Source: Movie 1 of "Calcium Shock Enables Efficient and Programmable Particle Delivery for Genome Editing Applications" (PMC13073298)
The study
The authors briefly lower extracellular calcium and spin the plate while adding cargo such as Cas9 ribonucleoprotein (RNP) to human iPS cells and organoids, then restore calcium. They test delivery, editing and side effects.

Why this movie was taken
It is part of the side-effect tests. Cardiomyocyte clusters were differentiated from AAVS1 LSL-tdTom human iPS cells, in which a stop cassette precedes tdTomato; the guide RNAs target this cassette, so red reports its disruption. Top row: mock (called untreated in the supplement). Bottom row: +RNP, Cas9 RNP given with the lipid reagent CRISPRMAX. Left: transmitted light, labelled Phase. Right: tdTomato (red). Live imaging was at day 28, 7 days after transfection. Phase was captured every 100 ms and red every 200 ms, in separate recordings, so left and right panels are not simultaneous; whether they show exactly the same field is not stated. Each panel has its own clock in seconds, and the clocks do not all agree. Scale bars 50 µm.

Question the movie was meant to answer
What movement, if any, do the clusters show with and without RNP treatment, and is there red signal in each?

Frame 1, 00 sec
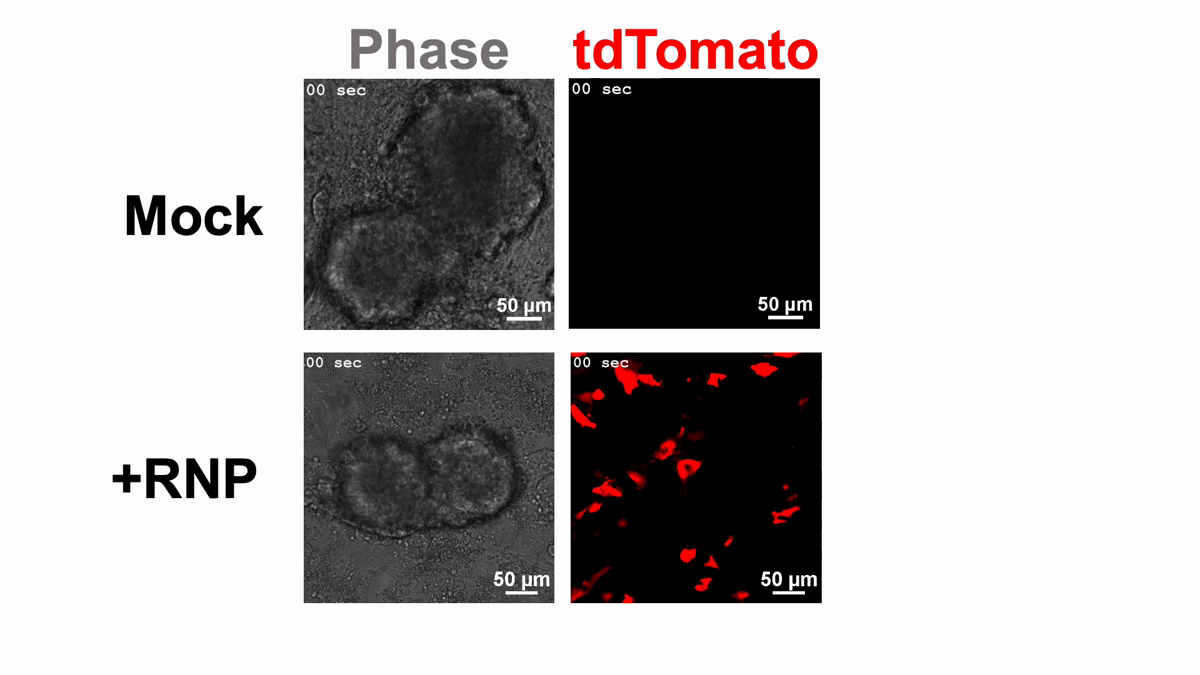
The system is day-28 human cardiomyocyte clusters, compact three-dimensional tissues thick enough to look dark in transmitted light, joined in pairs and surrounded by flatter cells or debris on the dish. In cardiomyocytes generally, an action potential opens L-type calcium channels, the calcium entering triggers more release from the sarcoplasmic reticulum, and myosin pulls on actin until calcium is pumped away. Gap junctions spread the excitation, so a coupled cluster shortens as a unit. The movie asks whether that machinery still runs a week after Cas9 RNP delivery, since lipid toxicity or DNA breaks could kill or uncouple cells.

Both clusters look cohesive, with continuous rims and no obvious disintegration, but one frame cannot show beating. Editing is already reported: scattered, angular or elongated cells in the +RNP field express tdTomato, meaning Cas9 disrupted the stop cassette in them or their ancestors and the promoter now reads through. Mock shows no detectable tdTomato, so the intact cassette appears tight. The mosaic suggests that only some cells received enough RNP, though silent or unsuccessful edits would also stay dark. The positive cells do not trace the paired cluster outline, so I cannot say whether they are cardiomyocytes or neighbouring non-muscle cells.

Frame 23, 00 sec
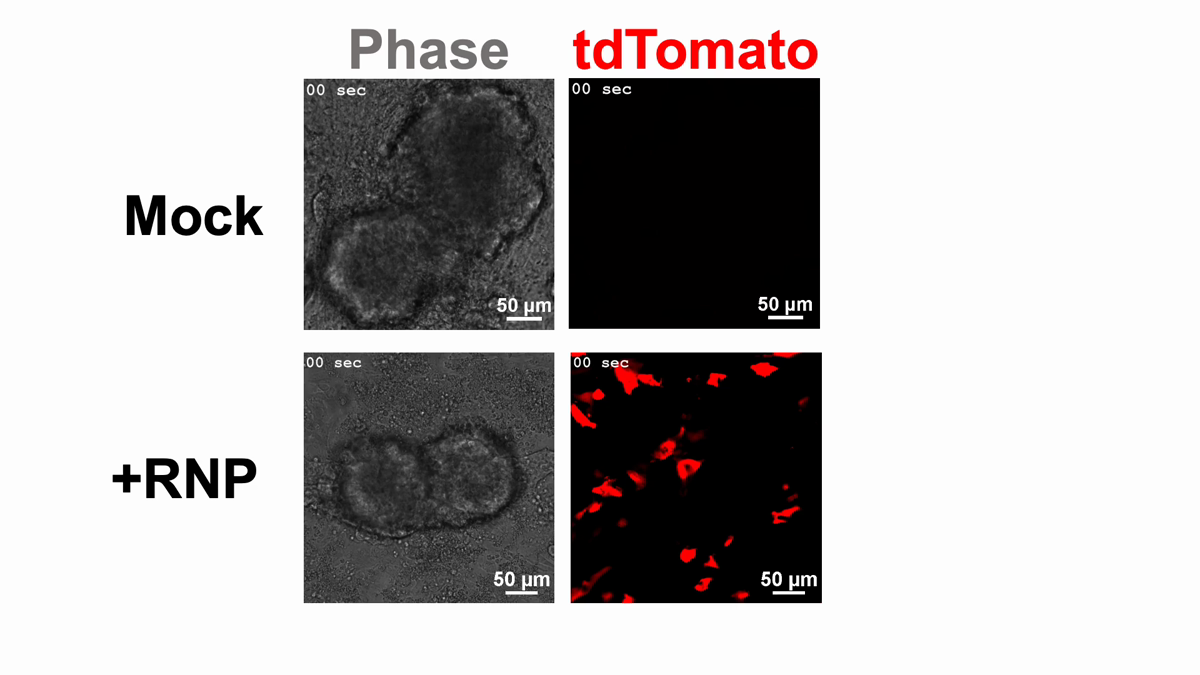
Both clusters sit in diastole for most of this interval, then the mock cluster begins to contract. For about 0.7 s the rims, the lobes and the necks between lobes stay in place, as expected with cytosolic calcium low and few myosin heads engaged. In the last tenth of a second the mock tissue starts to shift in both lobes and at the neck together, the onset expected when an action potential releases calcium through a coupled tissue. The +RNP cluster is still at rest. Human iPS-derived cardiomyocytes often beat once a second or slower, so its stillness over this short time is not evidence of damage.

The tdTomato-positive cells in the +RNP field keep their shape, position and brightness, and mock stays dark. Steady brightness is expected, because the protein accumulates over hours to days and reports a past edit rather than ongoing activity. The labelled cells are not visibly pulled here, which leaves their identity open.

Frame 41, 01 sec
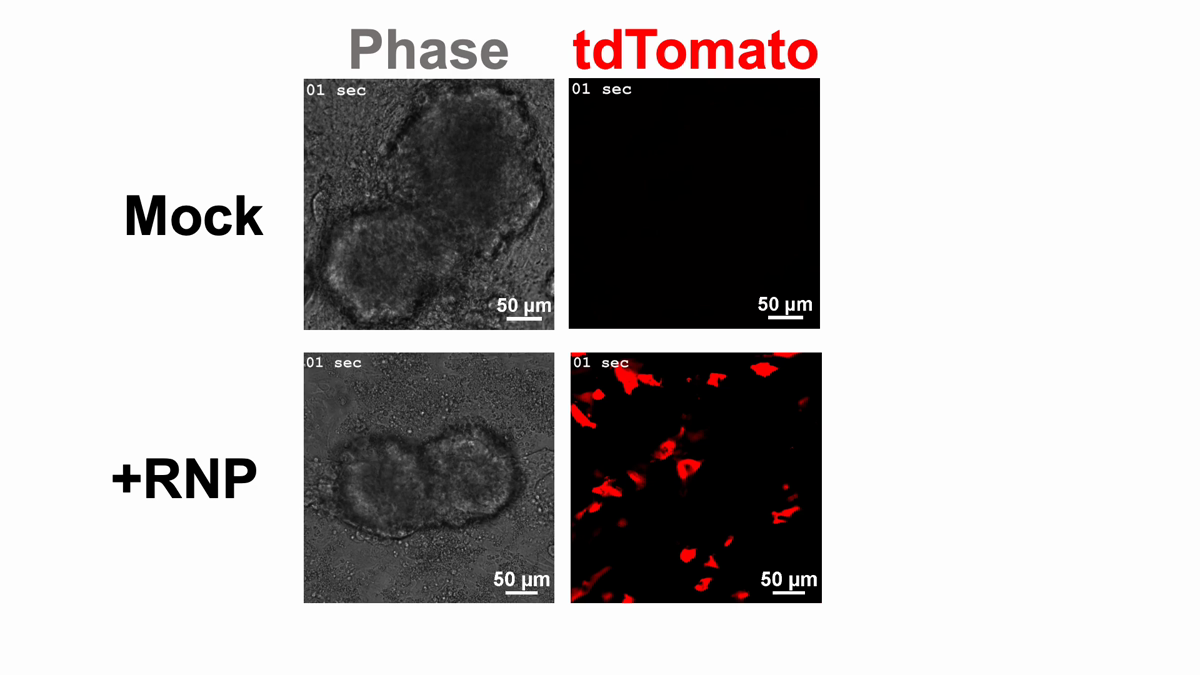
Both clusters complete or nearly complete a full beat here, so contraction works in the treated tissue as well as in mock. The mock cluster reaches peak shortening just before 1 second: its outer rims and the neck draw inward by roughly 2 to 4 µm, and it is almost back to rest by the end. The +RNP cluster follows about 0.2 s later. Its two opposite ends are pulled some 3 µm toward the neck, then it recoils and is about half relaxed at the end. The debris above and below it stays put, so this is tissue shortening and not stage drift or refocusing.

The speed fits a calcium transient: myosin engages within about 0.2 s, then lets go as calcium is pumped away and the stretched tissue recoils. Both lobes of each cluster move together, as expected if gap junctions couple them. Spontaneous firing fits the very low inward-rectifier potassium current reported in human iPS-derived cardiomyocytes (PMC4315032), which lets the membrane drift to threshold. Separate clusters pace themselves, so the offset between them means nothing.

The tdTomato-positive cells stay still in their separate recording, and mock remains dark.

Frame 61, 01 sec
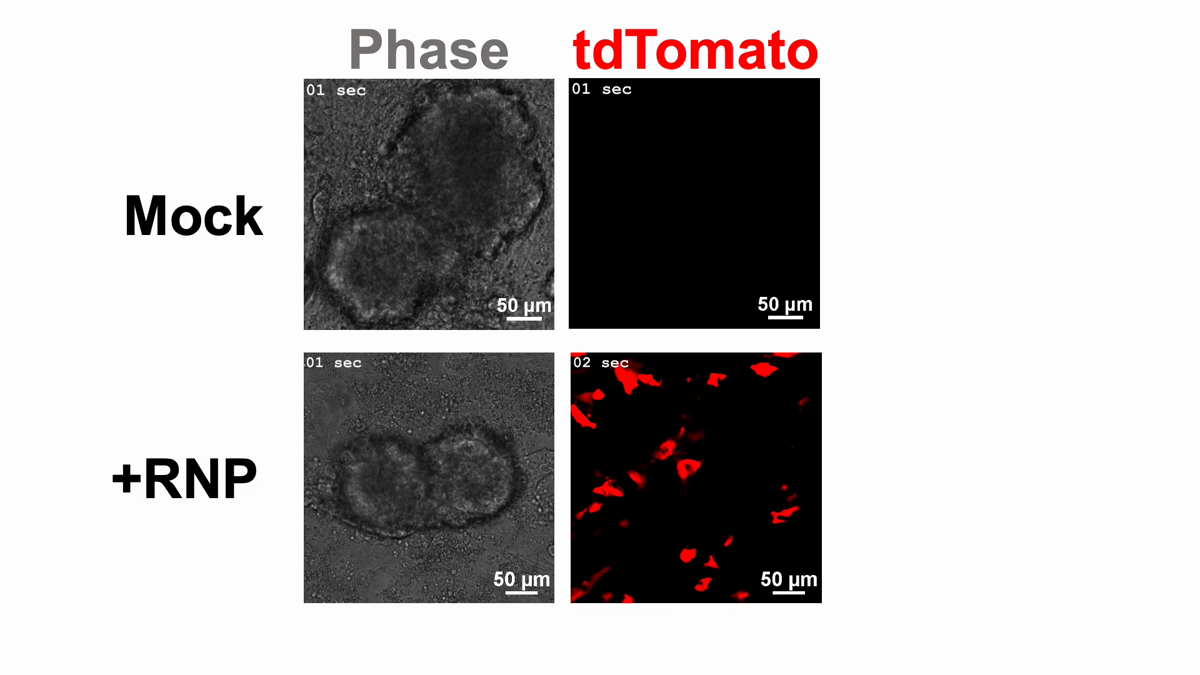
Both clusters finish relaxing and return to diastole, while the edited cells now make their own brief movement. The +RNP cluster is back at its resting shape within about 0.2 s, and mock creeps through the last of its recoil, consistent with calcium being cleared and myosin letting go. Neither cluster twitches again.

In the separate tdTomato recording, a subset of positive cells shifts sharply from about 1.6 s and starts to return by 2 s. Two groups on opposite sides of the field move toward each other, by about 1 to 4 µm, while positive cells farther away do not move at all, which excludes stage drift. The moving cells lie where the ends of the +RNP cluster are in the transmitted-light view and move the same way those ends did in the last beat. Probably the two recordings show the same field and these edited cells belong to, or are attached to, beating tissue. They shift almost as intact bodies, so they may be cardiomyocytes shortening with their neighbours or non-muscle cells being tugged; the movement alone cannot say which.

tdTomato stays equally bright, and mock remains dark.

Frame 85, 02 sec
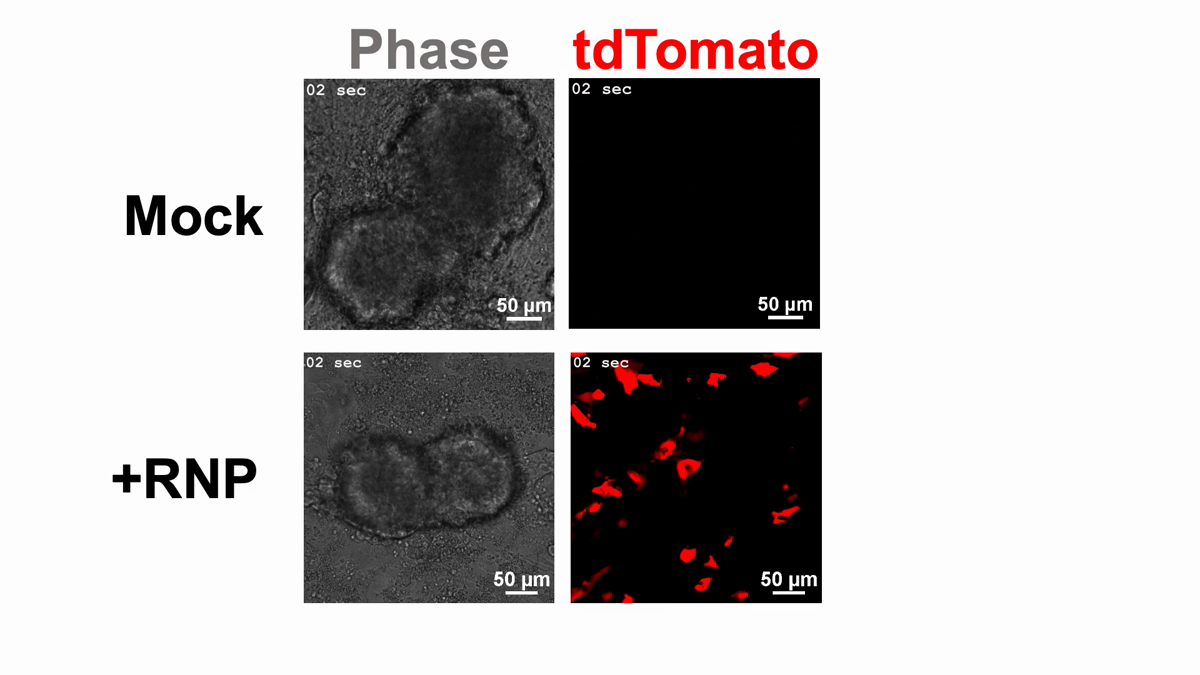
The system is mostly in diastole, and the +RNP cluster starts its next beat at the very end. Both clusters hold their resting shape for most of this interval. In the last tenth of a second, near 2.7 to 2.8 s, both lobes of the +RNP cluster begin to move and its ends start inward again, while debris on the dish stays in place. This is renewed shortening, not recoil, because the tissue had already returned fully to rest. It comes about 1.9 s after the previous onset, in keeping with spontaneous pacing in which the membrane drifts slowly back to threshold.

The mock cluster stays at rest. Separate clusters pace themselves independently, so this mismatch says nothing about a treatment effect on rate.

The tdTomato-positive cells complete their recoil by about 2.2 s and return to their starting positions, then stay still and equally bright; mock stays dark. That return supports a passing mechanical event rather than crawling or drift. The red recording is separate, so its beats cannot be matched one to one with those in transmitted light.

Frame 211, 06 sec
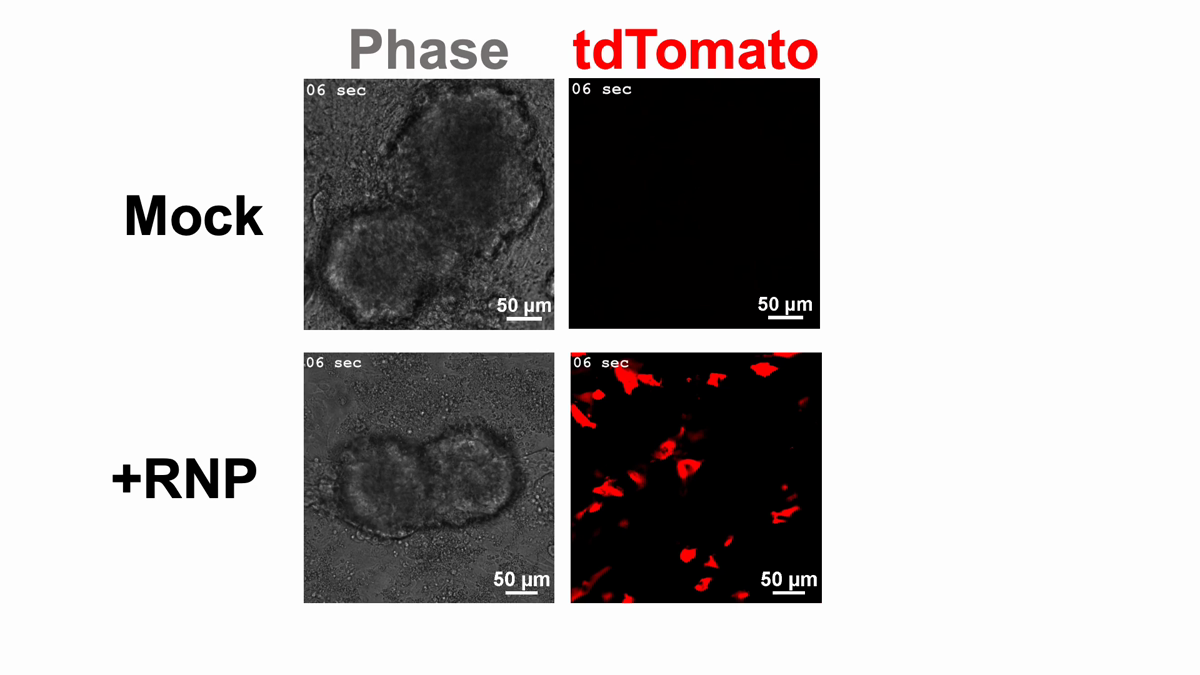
Both clusters beat regularly over these four seconds, each contraction followed by a full return to the resting shape. Mock contracts near 3.5 and 6.2 s, about 2.6 s apart. The +RNP cluster contracts near 3.0 and 5.2 s and is starting again at the end, about 2.0 s between onsets. In both, the tissue is strongly shortened for only about 0.4 to 0.5 s and then rests, the pattern expected of a brief calcium transient and a long diastolic drift back to threshold. The lobes of each cluster move together to within about a tenth of a second, which fits electrical coupling. The treated tissue therefore keeps pacing, contraction and relaxation a week after RNP, though two clusters with their own pacemakers cannot show whether treatment alters rate.

Neither cluster loosens, rounds up or sheds cells, so the treated tissue shows no visible loss of cohesion in this brief recording.

The tdTomato-positive cells near the positions of the +RNP cluster's ends are pulled inward again near 4.3 and 6.7 s and recoil each time, while distant positive cells stay still. Their 2.4 s interval is of the same order as the cluster's. Brightness is steady, and mock remains dark.

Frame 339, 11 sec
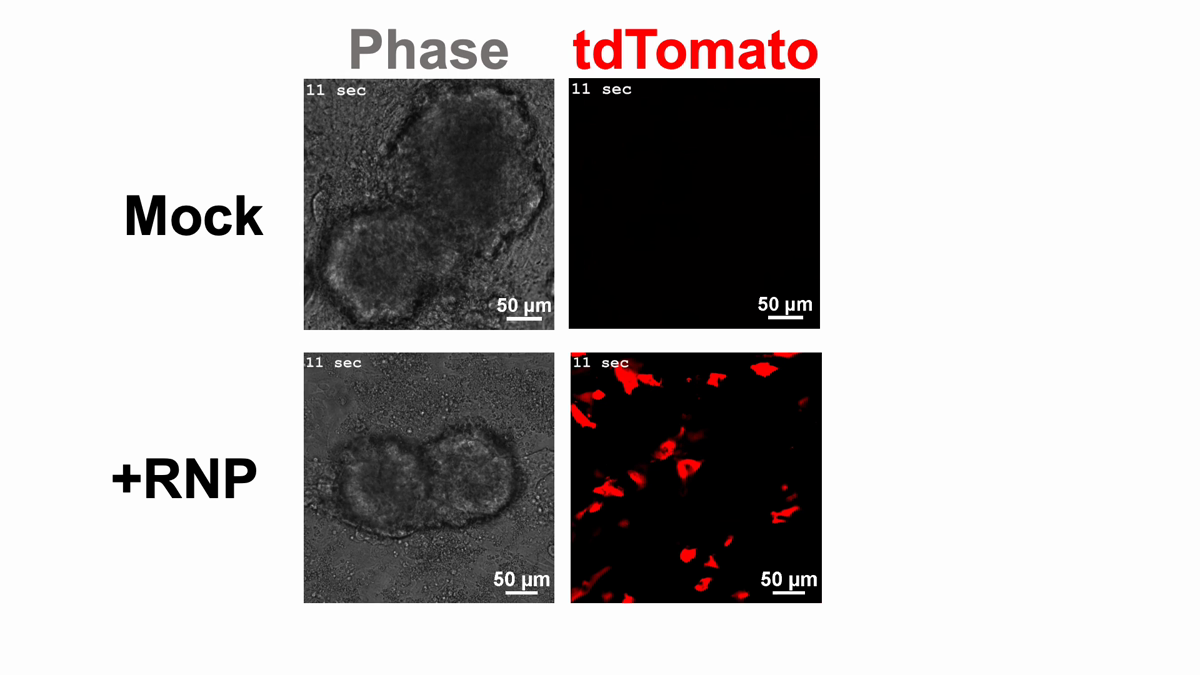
Both clusters go on beating as coupled tissues in this interval. Mock contracts once, near 8.8 s: its outer rims draw inward, the neck shifts with them, and within about half a second the tissue is nearly back to its starting shape; another contraction is just beginning at the end. The +RNP cluster contracts near 7.2 and 9.4 s, with its opposite ends converging each time by about 3 µm. A fast shift followed by recovery fits a calcium transient that engages myosin in many cells, then clears as the sarcoplasmic reticulum takes calcium back up. Because the two ends of each cluster move toward each other, neither lobe is simply dragged along by the other, which strengthens the case that excitation reaches both.

The mock cluster's contraction also tugs the flatter tissue beside it, so force passes beyond the cluster. The debris field around the +RNP cluster stays still apart from the tissue attached at its ends.

The edited cells near those ends move inward near 9.1 s, recoil, and start again near 11 s. Their tdTomato is unchanged, and mock stays dark.

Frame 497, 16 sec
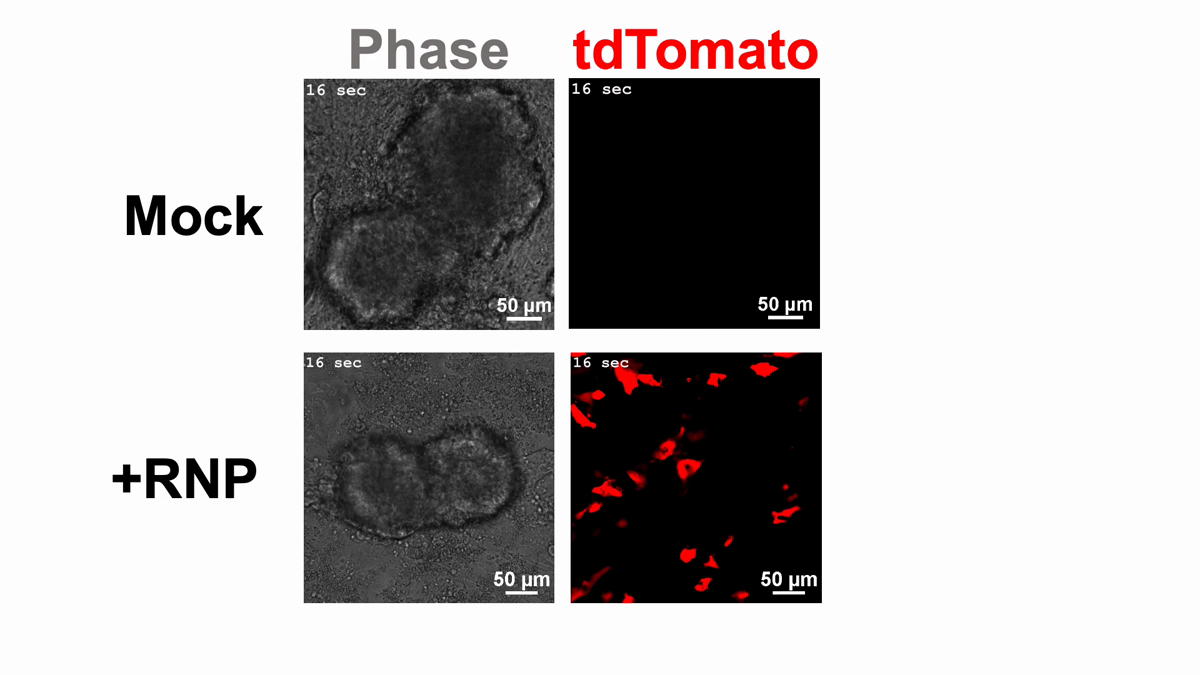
Both clusters keep a steady rhythm. Mock beats near 11.4 and 14.0 s, and the +RNP cluster near 11.6, 13.9 and 16.3 s, the last just starting to relax as the interval ends. Each beat repeats the same geometry, with rims or ends drawn inward and then released, as expected when excitation spreads through the same coupled cells and the tissue pulls against the same attachments. Mock onsets are about 2.7 s apart here. The +RNP onsets are 2.2 to 2.4 s apart, a little longer than the 1.9 to 2.0 s of its first beats, so its pacing is slowing slightly. That drift could come from cooling or light on the stage or from ordinary variation in spontaneous depolarization, and nothing here ties it to editing.

The treated cluster's movement is as reproducible from beat to beat as mock's, and its rim stays intact.

The edited cells near the cluster's ends follow the same pattern in their own recording: they finish the movement of 11 s and move inward again near 13.7 and 15.8 s. tdTomato stays equally bright, and mock stays dark.

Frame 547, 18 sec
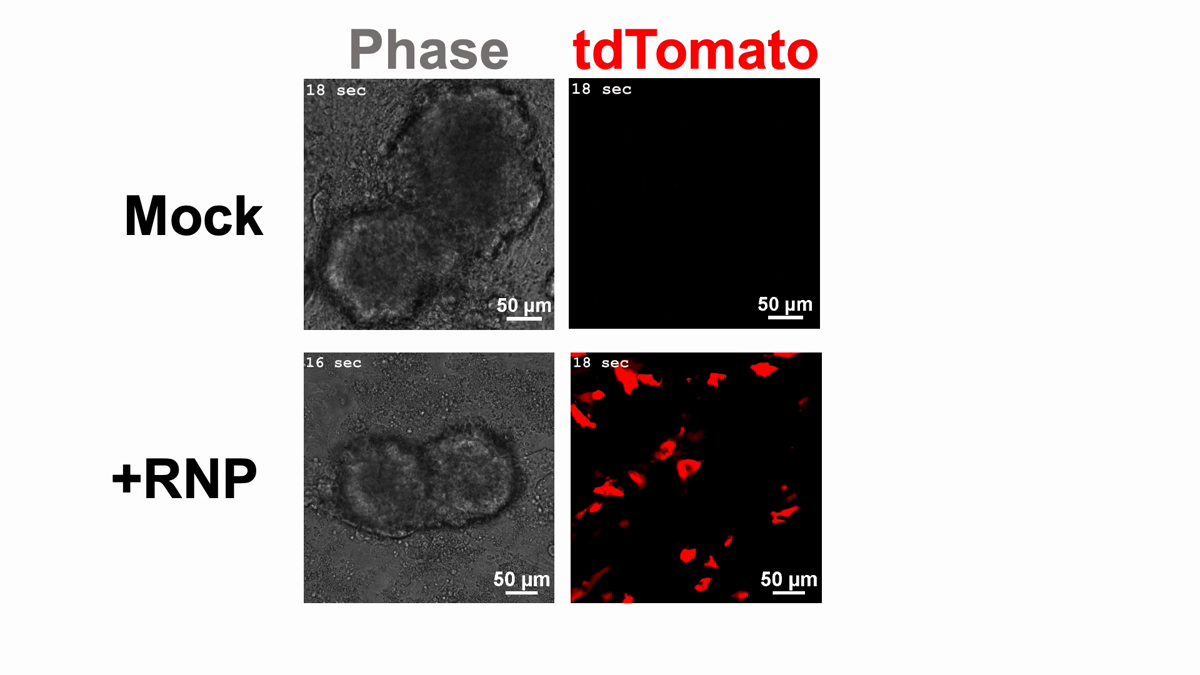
The mock cluster makes one more full beat, near 16.6 s, and the +RNP cluster finishes relaxing from its last one. Mock shortens in both lobes and at the neck, then is close to its resting shape by about 17 s, about 2.6 s after its previous onset. Across the recording its onsets are spaced a steady 2.5 to 2.7 s, about 23 beats a minute. This is slow but of the same order as the 4 beats per 15 s counted in one human iPS-derived cardiomyocyte culture (PMC8973792).

The +RNP cluster returns to its resting shape by about 17 s of mock time, but its own clock stays at 16 seconds while the others reach 18. Its recording has ended on a held, relaxed frame, so the later stillness says nothing about arrest. Up to that point the tissue beats and remains cohesive.

The tdTomato-positive cells rest until nearly 18 s, then the ones near the cluster's ends begin another inward shift with no loss of signal. Mock stays dark.

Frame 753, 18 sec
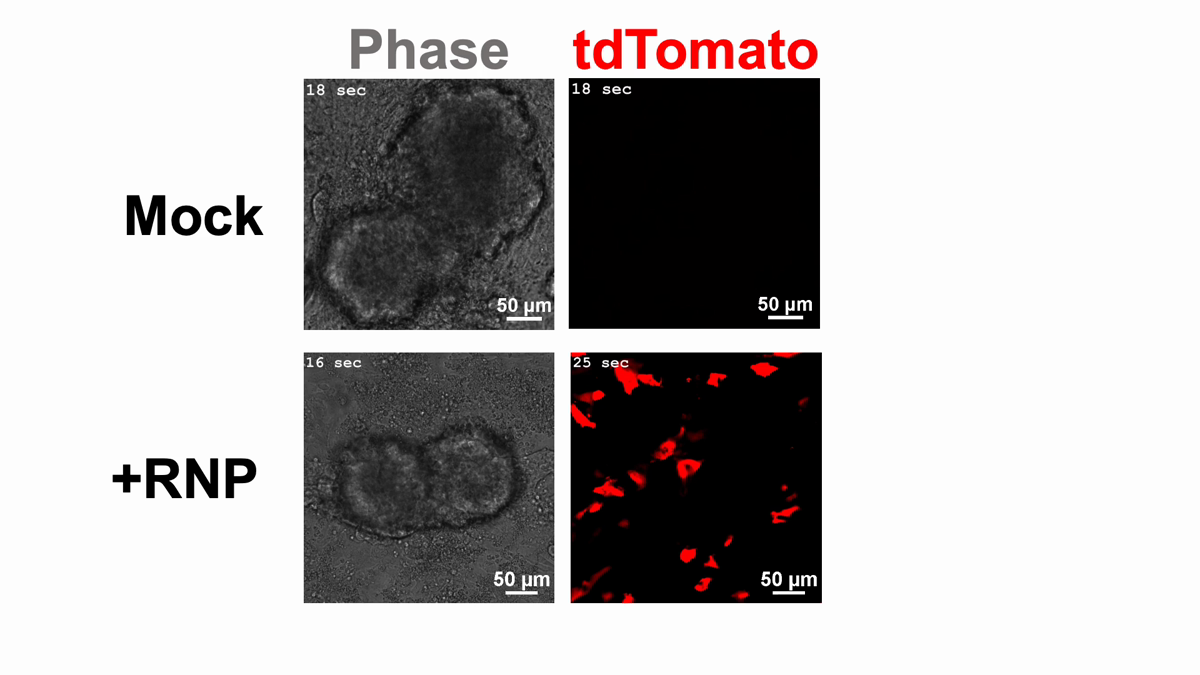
The edited cells keep being moved by beating for about seven more seconds in the only recording still advancing. The positive cells near the +RNP cluster's ends finish the shift begun at 18 s, move inward again near 20.4 and 22.7 s, and are moving once more near 25 s. The spacing is a regular 2.2 to 2.4 s. After each pull they return to the same place, and distant positive cells stay fixed, so the tissue around them still contracts and relaxes. Mock tissue and its tdTomato channel are held at 18 seconds and the +RNP cluster at 16, so their stillness says nothing about arrest.

Steady tdTomato fits a long-lived protein made from an already disrupted stop cassette, and intact outlines give no sign of lysis. Saturated signal in parts of the cells could hide small brightness changes.

Taken together, both clusters beat repeatedly, mock shows no detectable tdTomato, and some edited cells move with the rhythm. Whether they contract themselves or are carried by neighbouring muscle remains open, and one cluster per condition cannot show that contractility is equal.

